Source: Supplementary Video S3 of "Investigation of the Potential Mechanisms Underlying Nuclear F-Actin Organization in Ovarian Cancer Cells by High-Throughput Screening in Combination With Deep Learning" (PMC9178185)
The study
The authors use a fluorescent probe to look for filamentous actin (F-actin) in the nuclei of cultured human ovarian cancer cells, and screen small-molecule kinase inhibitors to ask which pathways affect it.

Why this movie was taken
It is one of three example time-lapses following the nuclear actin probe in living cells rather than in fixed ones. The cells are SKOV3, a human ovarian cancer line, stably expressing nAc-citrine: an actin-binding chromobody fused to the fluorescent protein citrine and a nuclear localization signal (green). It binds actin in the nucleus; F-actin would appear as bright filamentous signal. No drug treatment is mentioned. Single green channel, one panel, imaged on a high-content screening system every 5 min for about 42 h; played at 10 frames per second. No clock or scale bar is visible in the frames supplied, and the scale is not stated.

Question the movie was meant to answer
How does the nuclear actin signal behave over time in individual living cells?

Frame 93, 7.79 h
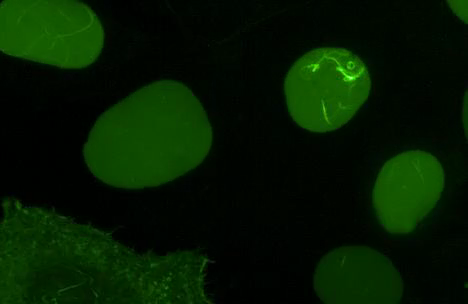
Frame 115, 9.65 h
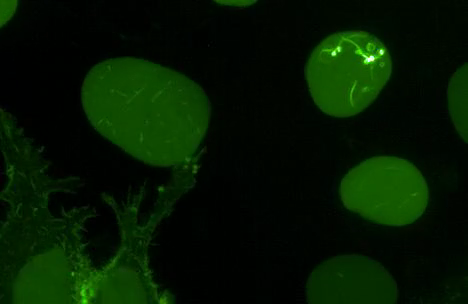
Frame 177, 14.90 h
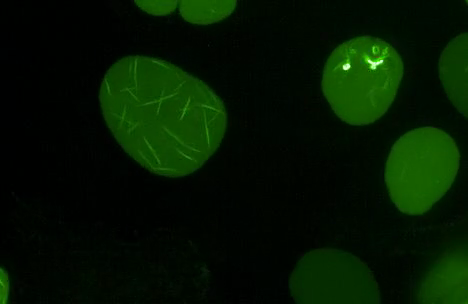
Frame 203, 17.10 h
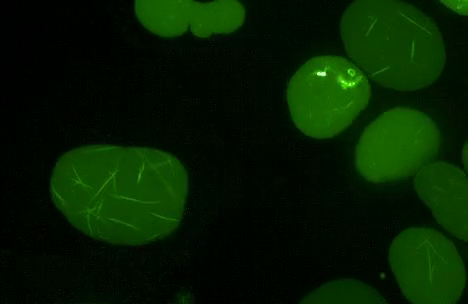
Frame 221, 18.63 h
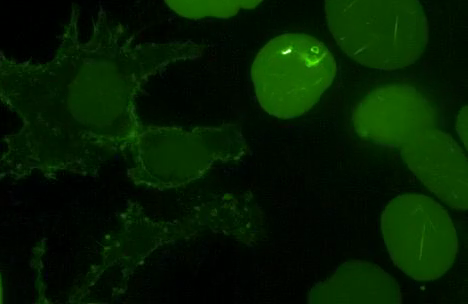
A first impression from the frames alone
Nuclear filament competence seems to be inherited through mitosis although the filaments are not. Seen: the two parents with conspicuous F-actin (the bundle-bearing nucleus opening at 7.71 h and the rod-filled large nucleus opening at 17.27 h) gave daughters that rebuilt filaments within about 0.5-1.5 h. The filament-free dim parent and the oval parent with one short rod gave daughters with no clear filaments for 12 h and 3.5 h. Established: envelope breakdown mixes nucleus and cytoplasm. Inference: what passes through division may be a level of nucleators, crosslinkers or importin-9/exportin-6 balance, so each lineage resets to its own set point. Probe level is inherited too and is the main confounder, but the 38.5 h daughters looked about as bright as the large nucleus did. With four families, one only partly followed, this is a pattern to test.

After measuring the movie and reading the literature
Nuclear actin filaments re-form in some daughter cells
When these cancer cells divide, their nuclear actin filaments vanish and all four filament-rich parents seen gave daughters that rebuilt them, but one of four nearly filament-free parents gave filament-bearing progeny too and one lineage gained and lost filaments, so inheritance is not shown.

The test that inheritance needs, parent against daughter filament content matched for probe level and compared with shuffled pairs, could not be run: there are 8 classable families in three movies. A hand Fisher test on the counts gives p between 0.05 and 0.12 without any brightness correction.

Nuclear actin filaments in these cells disappear when the nuclear envelope opens and the probe floods the cell. Four of four filament-rich parents gave filament-bearing daughters. The clearest is the large nucleus that opens at frames 204-205: index 0.063 before, 0.072 and 0.070 in its daughters at almost the same brightness, with rods back in about 0.5-1 h. Bundled parents in Videos 1 and 2 each gave two filament-rich daughters. The first bundled parent's daughter was seen only at the frame edge. Three of four clear or near-clear parents gave essentially clear daughters. Sisters matched in five of five families. So far the reader is right.

Three things weaken the inheritance reading. First, one overlooked division goes the other way. A bright nucleus with only fine lines (0.020) rose, opened near frame 242, and a nucleus re-formed there had many thin filaments by frames 283-300 (0.050). Identity rests on position because the cell left focus, and the signal is weaker than in the large nucleus's daughters. A second Video 2 division looked similar by eye, but the index does not separate parent and daughter, so I do not count it. Second, the state is not stable within a family. The large parent was filament-free for over eight hours, gained rods at constant brightness, and its daughters lost most of theirs over about 10-13 hours, partly at the frame edge and in one focal plane. Third, the dim 'filament-free' nucleus had carried a rod about 20 hours before dividing.

Probe level is a partial confounder: it correlates with filament content across main-movie tracks (rho 0.51) but not in Video 1 (-0.06).

My explanation, inferred at about 60%, is a fresh round of assembly in early G1, with sisters alike because they split one cytoplasm at one cell-cycle time. Cause and cell-cycle phase are untested, and the daughters that stayed clear are not explained by a universal G1 burst. Early-G1 nuclear F-actin is published (second-hand), and binucleate cells with EN-actin always had matching nuclei (PMC4110419). The source paper calls the filaments long-lived; I found no parent-daughter comparison in the passages read or in Figure 1 and Image1. What is left as new is a small, inconclusive parent-daughter count.

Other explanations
(a) Clonal or heritable competence (nucleators, crosslinkers, actin transport). For: 7 of 8 classed families concordant. Against: E; switching within B; hand Fisher p 0.05-0.12, brightness not removed. About 20%.
(b) Probe level sets filament content and is itself inherited. For: brightness and index correlate across main-movie tracks (rho 0.51, p 0.002); the dimmest family makes none, bright E does. Against: rho -0.06 in Video 1; Video 1 has bright nuclei without clear filaments (median 180, 0.028) and dim ones with rods (50, about 0.09-0.10); B changes about fivefold at near-constant brightness; B and D are near-matched yet differ. Tracks repeat cells, so p overstates. About 15%.
(c) Focus or out-of-plane filaments hide content (single plane supplied). For: the E parent blurs before division, the sixth division is unusable, and B's daughters' late decline could be partly focal. Against: E was sharp and nearly clear at frames 160-200; negative daughters stay clear for hours in focus. As the whole explanation, about 5%.

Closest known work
PMC4110419 (Kalendova 2014; passages read) is the nearest paper opened. Same: some nuclei form filaments and others do not, not determined by EN-actin level; and in binucleate U2OS cells 'both nuclei always contained the same pattern'. Differs: overexpressed NLS-actin, two nuclei in one cytoplasm, a mitotic block rather than productive division, no parent-to-daughter scoring in the passages read. Left as new: parent-and-daughter scoring across productive divisions, 8 families, not conclusive.
Baarlink 2017 (Nat Cell Biol), not opened; seen only as described in PMC7052122 (passages read): nuclear F-actin polymerises in early G1 and aids nuclear expansion. Transient there, lasting hours here.
PMC10214854 (zebrafish embryo; abstract only): nuclear F-actin accumulates in interphase and leaves patches near chromosomes after breakdown; no lineage comparison in the abstract.
PMC9178185 (source, passages read): persistent filaments, no lineage analysis found.

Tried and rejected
Not run: regression on probe intensity or shuffled pairs matched for brightness; 8 classed families, several at the edge, cannot support it. The hand Fisher test did not reach a firm result (p 0.05-0.12). My earlier reading of the second Video 2 division as discordant was dropped: the index does not separate parent (0.043) and daughter (0.042). Watershed and median-filter segmentation gave no result (a check returned nothing, a check timed out) and was replaced. Merged nuclei (area above 9,500) were excluded from the correlation only. The Video 2 correlation was lost to output truncation and is not used. Video 1's right-hand rounded cell (frame 124 on) seems to stay rounded and shrink, so was not used.

